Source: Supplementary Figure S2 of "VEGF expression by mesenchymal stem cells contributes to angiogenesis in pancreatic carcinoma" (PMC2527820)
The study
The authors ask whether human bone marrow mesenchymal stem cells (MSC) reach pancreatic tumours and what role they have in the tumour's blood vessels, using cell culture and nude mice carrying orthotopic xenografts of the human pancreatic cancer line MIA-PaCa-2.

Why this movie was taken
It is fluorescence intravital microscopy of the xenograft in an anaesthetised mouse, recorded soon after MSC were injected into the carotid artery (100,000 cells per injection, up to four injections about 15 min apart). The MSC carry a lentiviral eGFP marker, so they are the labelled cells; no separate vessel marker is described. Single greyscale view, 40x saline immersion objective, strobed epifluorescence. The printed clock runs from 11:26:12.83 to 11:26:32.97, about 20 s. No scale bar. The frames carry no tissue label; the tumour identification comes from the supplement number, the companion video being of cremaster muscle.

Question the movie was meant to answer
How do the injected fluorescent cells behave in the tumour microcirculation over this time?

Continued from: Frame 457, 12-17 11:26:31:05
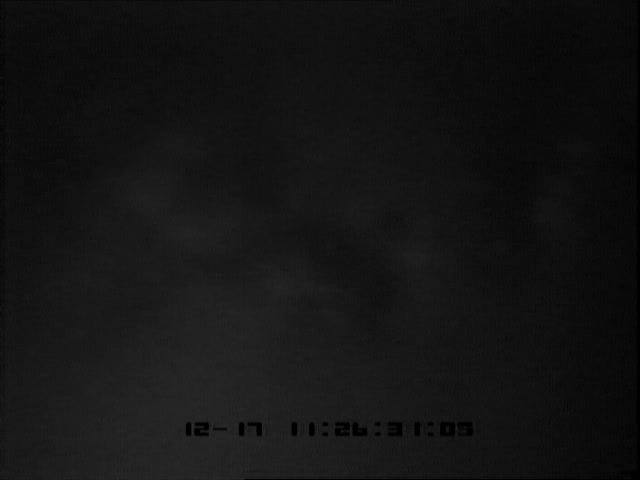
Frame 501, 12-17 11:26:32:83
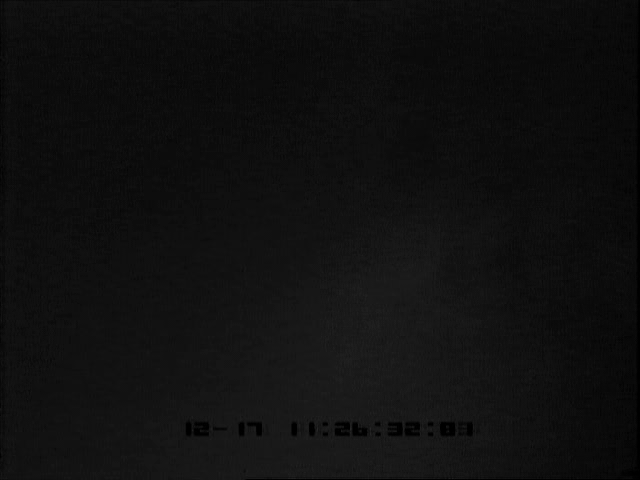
A dim body again follows the MSC's former path through the tumour, before the tissue shifts bodily in an unaccustomed direction. It passes beside the streak and its lower end from about 31:19 to 31:63, at a steadier speed than the MSC, and a fainter one probably crosses the dark gap near 31:43–31:47. The path is therefore still open to flow about 6 s after the MSC left it, so a lasting plug in the imaged stretch is unlikely. Neither body is bright enough to be called an MSC.

The tissue moves toward the excursion side by 32:23, then from about 32:35 to 32:63 travels to the opposite side by several cell widths while in focus. The paired spots, patches and streak move together, so this is tissue displacement and not cell transport. A stage adjustment fits, as would a body movement or irregular respiratory effort. By 32:83 the tissue is nearly lost toward the usual side, about 1.9 s after the last low point.

Across nearly 20 s, only one cell has been bright enough to recognise as an MSC, and it slowed before moving on. Its fate out of focus is unknown.

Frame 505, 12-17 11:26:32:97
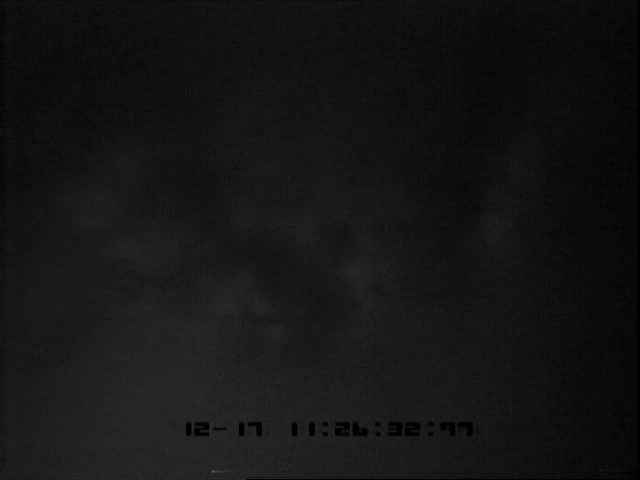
The tumour recoils from its last recorded breathing-like stroke, and no MSC is seen arriving, leaving or moving along a vessel. At 32:83 the tissue shows only a broad glow on the excursion side. Within about 0.1 s the soft patches and dark oblique band re-form, then the streak, all sliding back together and still moving at 32:97. A quick return toward the usual arrangement fits elastic recoil and continuing breathing. Because the record ends before the tissue settles, it cannot show whether the unusual opposite shift at 32:59 was temporary or a lasting displacement.

No bright line appears during this return, for the fourth stroke since the MSC disappeared, and none lies beside the returning streak, though blur limits that check. The movie therefore supports slow, interrupted passage of one MSC through this tumour field. One cell cannot show how MSC usually behave here, and later adhesion or exit from the vessel would fall outside these 20 s.

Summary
Injected MSC reach a tumour through its arterial supply and may pass, wedge in narrow vessels or adhere to endothelium. Here the tumour was moved, probably by breathing: every 1.2–2.3 s it slid sideways, left focus and recoiled within a few tenths of a second. Between breaths it swayed about 5.6 times per second, a rate that fits heartbeat. Larger shifts near 28:5–28:7 and 32:4–32:6 were not breathing strokes and may be stage adjustments. The streak, patches and paired spots moved together, so they belong to the tissue.

Relative to that tissue, some twenty small dim bodies travelled through the field, all in a consistent direction. They trace two channels that converge below the streak, one of them running beside it, and a faster central channel through the dark gap between the patches. They are at least 20 times dimmer than the MSC and cannot be identified.

One much brighter body, probably an eGFP-labelled MSC, arrived beyond the upper end of the streak at about 24:07 and crept about one cell width in half a second. During the stroke from 24:67 to 24:97 it advanced about five and a half further widths less the first slow creep, about four in all. It then crept beside the streak until 25:33, moved faster past its lower end, dimmed by 25:87 and was gone by 26:09, probably into deeper tissue. It had not reappeared by 32:97.

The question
The movie answers this partly. One probable MSC slowed but kept moving, crossing the view in about 2 s along a channel that dim bodies used before and after it. One of these, near 17:43–18:27, crept and then stepped forward in the same stretch at similar speeds, so the MSC's slowness probably reflects that vessel more than adhesion. Dim bodies passing near 26:03–26:59, 27:91–28:31 and 31:19–31:63 show that the MSC did not plug it there, but lodging deeper or beyond the field is not excluded. By contrast, a labelled body in the companion cremaster movie holds one position for over 20 s. Vessel walls are unmarked, and a single recognisable cell cannot give an arrest rate.

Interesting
First, the MSC and several dim bodies slowed beside the middle of the streak. A bend, a narrowing or a descent in depth, which would foreshorten motion, could cause this. In mouse lung, MSC moved in hops through capillaries before arresting by size [PMC7933415]. Confidence in a shared slow place is moderate; in its cause, low. A plasma dye with fast volume imaging would test it.

Second, the MSC advanced several widths during one breathing stroke. Compression might push a tightly fitting cell on, but a dim body left the same slow place between breaths, so a breath is not required. Confidence is low. Imaging many cells with recorded respiration could test it.

Third, the dim bodies may be host leukocytes, MSC fragments or weakly expressing MSC. Recording before injection, separating eGFP from autofluorescence by spectrum and labelling host leukocytes would decide. The paired spot, fixed from about 14:8 to the end apart from losses of focus, is more likely an autofluorescent host cell than an arrested dim MSC; confidence is moderate.

